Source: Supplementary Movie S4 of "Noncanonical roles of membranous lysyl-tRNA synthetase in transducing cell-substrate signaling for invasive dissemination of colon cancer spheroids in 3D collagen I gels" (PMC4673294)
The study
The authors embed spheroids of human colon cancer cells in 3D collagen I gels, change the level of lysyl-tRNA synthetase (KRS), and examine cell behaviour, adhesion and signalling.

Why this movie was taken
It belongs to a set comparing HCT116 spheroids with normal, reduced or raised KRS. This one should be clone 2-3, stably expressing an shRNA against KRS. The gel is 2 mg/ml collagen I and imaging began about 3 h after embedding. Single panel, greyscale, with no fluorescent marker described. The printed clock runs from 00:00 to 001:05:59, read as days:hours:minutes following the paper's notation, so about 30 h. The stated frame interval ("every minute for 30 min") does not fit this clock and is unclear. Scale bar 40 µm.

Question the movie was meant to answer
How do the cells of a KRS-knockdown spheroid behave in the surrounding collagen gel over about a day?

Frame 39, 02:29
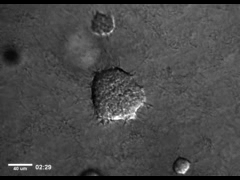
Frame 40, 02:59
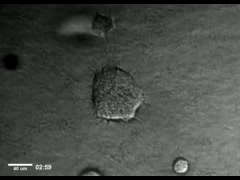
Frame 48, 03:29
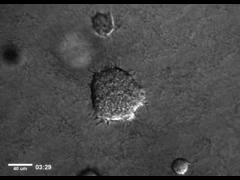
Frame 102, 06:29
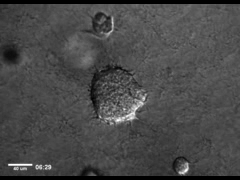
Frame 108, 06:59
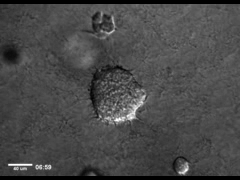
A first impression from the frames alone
One border site tries repeatedly to lead and fails each time. Frames: the same corner bears a long spike at 02:29, a creased lobe at 06:29, a row of spikes at 08:29-08:59, a pointed advance of about 7 µm at 09:30-11:00, parallel spikes at 12:59, and a coarse lobe-like patch at the end. Each outward episode withdraws with almost no net gain. Established: collective invasion often starts from a leader cell that keeps its adhesions and draws followers. Inference: one cell, or a local feature of the gel, may keep the site active while adhesion maturation, matrix clearance or release from neighbours fails. The movie thus offers a place to look for the blocked step. The lobes cannot be assigned to the same cell.

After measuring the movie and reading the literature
A busy spheroid corner, but one clear push
One corner of this cancer spheroid was among the most active parts of its border and once pushed out about 7 µm before pulling back, but spikes also came and went elsewhere around the border, so a single leader cell that keeps failing is not shown.

What cannot be tested comes first: no cell outlines, one focal plane, no adhesion or collagen marker, and one image per half hour. So neither 'one cell' nor any mechanism can be checked. N is one spheroid.

The first reader saw one corner of a KRS-knockdown spheroid try repeatedly to lead an invasion and fail. Of six listed events, five are visible, but only one is a clear advance of the body: about 7-8 µm at 9-10.5 h, gone by 11.5 h. The others are thin spikes and a small crease. The last, a 'lobe' in the final frame, is interior texture. The early and late spikes are about 25 µm apart, so the site is broader than one spot.

Is the corner special? My two measures disagree. A static measure put its four bins at 2-14 active time points, against 36 in the adjoining notch, 27 at the top and 23 at lower left. That measure suffers from DIC shading, so I measured change between successive images instead. Here the corner's best bins rank second and third of 20 over 2-14 h, behind lower left, and the corner leads at 8-14 h. As a four-bin window it ranks second or fourth of 20. This goes against my first reading: the corner is a favoured site. It is not the only one, since all 20 bins are active in at least a quarter of intervals. Its best bins are active in 21 and 22 of 22 intervals, with one and two episodes, so repeated separate attempts are not resolved.

Border activity then falls after about 14 h. Change in the distant gel falls too, by less in absolute terms, so part of this decline may be settling or noise; gel texture remains sharp.

Spikes that change with time appear in all four other movies opened, by eye. A corner that repeatedly fails was shown in none, though tracking was adequate only in S3. In parental S1 a long right-edge protrusion seen at 10-16 h is much shorter by about 21 h, while others persist or release cells. Withdrawal alone is therefore not specific to knockdown.

The paper shows this spheroid in Fig 1A, and apparently again in Fig 5E, and calls knockdown spheroids static. It does not mention bulges. Its rescue by ERK or paxillin, but not MT1-MMP, is compatible with poor stabilisation, which this movie does not test. Spheroid protrusions that extend and retract are known.

Conclusion: a favoured, persistently probing corner with one reversible bulge. 'Leader' and 'repeatedly fails' go beyond what is seen.

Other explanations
1. Local gel feature or convex shape next to the notch keeps the corner active, about 25%. FOR: persistent activity there, 21-22 of 22 intervals, and an active adjoining notch. AGAINST: no visible fibre track; flatter lower-left border at least as active. Needs fibre imaging; cannot be run.
2. One cell repeatedly tries to lead and fails (finding's reading), about 10%. FOR: the same persistence; several events in 2-13.5 h. AGAINST: 1 clear advance, no resolved cycles, displaced spikes, no cell outlines, no clear outward event after 14 h. Needs labelled cells; cannot be run.
3. Rounding or movement through the focal plane, about 5%. FOR: single plane. AGAINST: gel texture steady and discrete spikes resolved. Needs a z-stack.
4. Failed adhesion maturation or matrix clearance is a mechanism compatible with 1, 2 or the main reading; untested here. In the paper ERK or paxillin restores dissemination and MT1-MMP does not, which argues against clearance as the sole block in these clones.

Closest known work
Nearest: PMC13768457 (passages opened): MDA-MB-231 spheroids whose transient protrusions extend, retract, merge and bifurcate over about 20 h, a few becoming dominant branches. Same: early probing with retraction at a spheroid border. Left as new: only that it is seen, in one KRS-knockdown HCT116 spheroid, with no branch maturing.
PMC8394122 (passages opened): MCF10A acini with microspikes over the whole surface, local hot spots, lifetimes of minutes. Same: border-wide spikes with local hot spots. Different: finer scale, basement membrane, stiff substrate.
PMC11053316 (passages opened): APC actin nucleation and leader protrusions in colorectal spheroids in collagen; calls HCT116 non-invasive without TGF-beta. Different perturbation.
PMC4673294 (source, read): no dissemination after KRS knockdown; rescue by ERK or paxillin.
PMC2684528 (abstract opening only): poor adhesion of protrusions causes edge shrinkage after Nudel knockdown.

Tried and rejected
My first conclusion, that the corner was not a hot spot, rested on a check and was withdrawn after the shading-free test in a check. Local-variance segmentation merged spheroid and gel. The first straightened-border spike map used a poorly fitting contour. Checks failed on coding errors. Polar edge tracking: S4 usable except two sectors beside a blurred object; S3 roughly usable; right side of S5 failed, so no S5 numbers are used. Thresholded 'spike tip' readings broke up. Automatic spike-row picking in a check mostly locked onto the static notch (rows 110-114); only its peaks at 2-2.5 h and 10.5-11.5 h agree with the images.

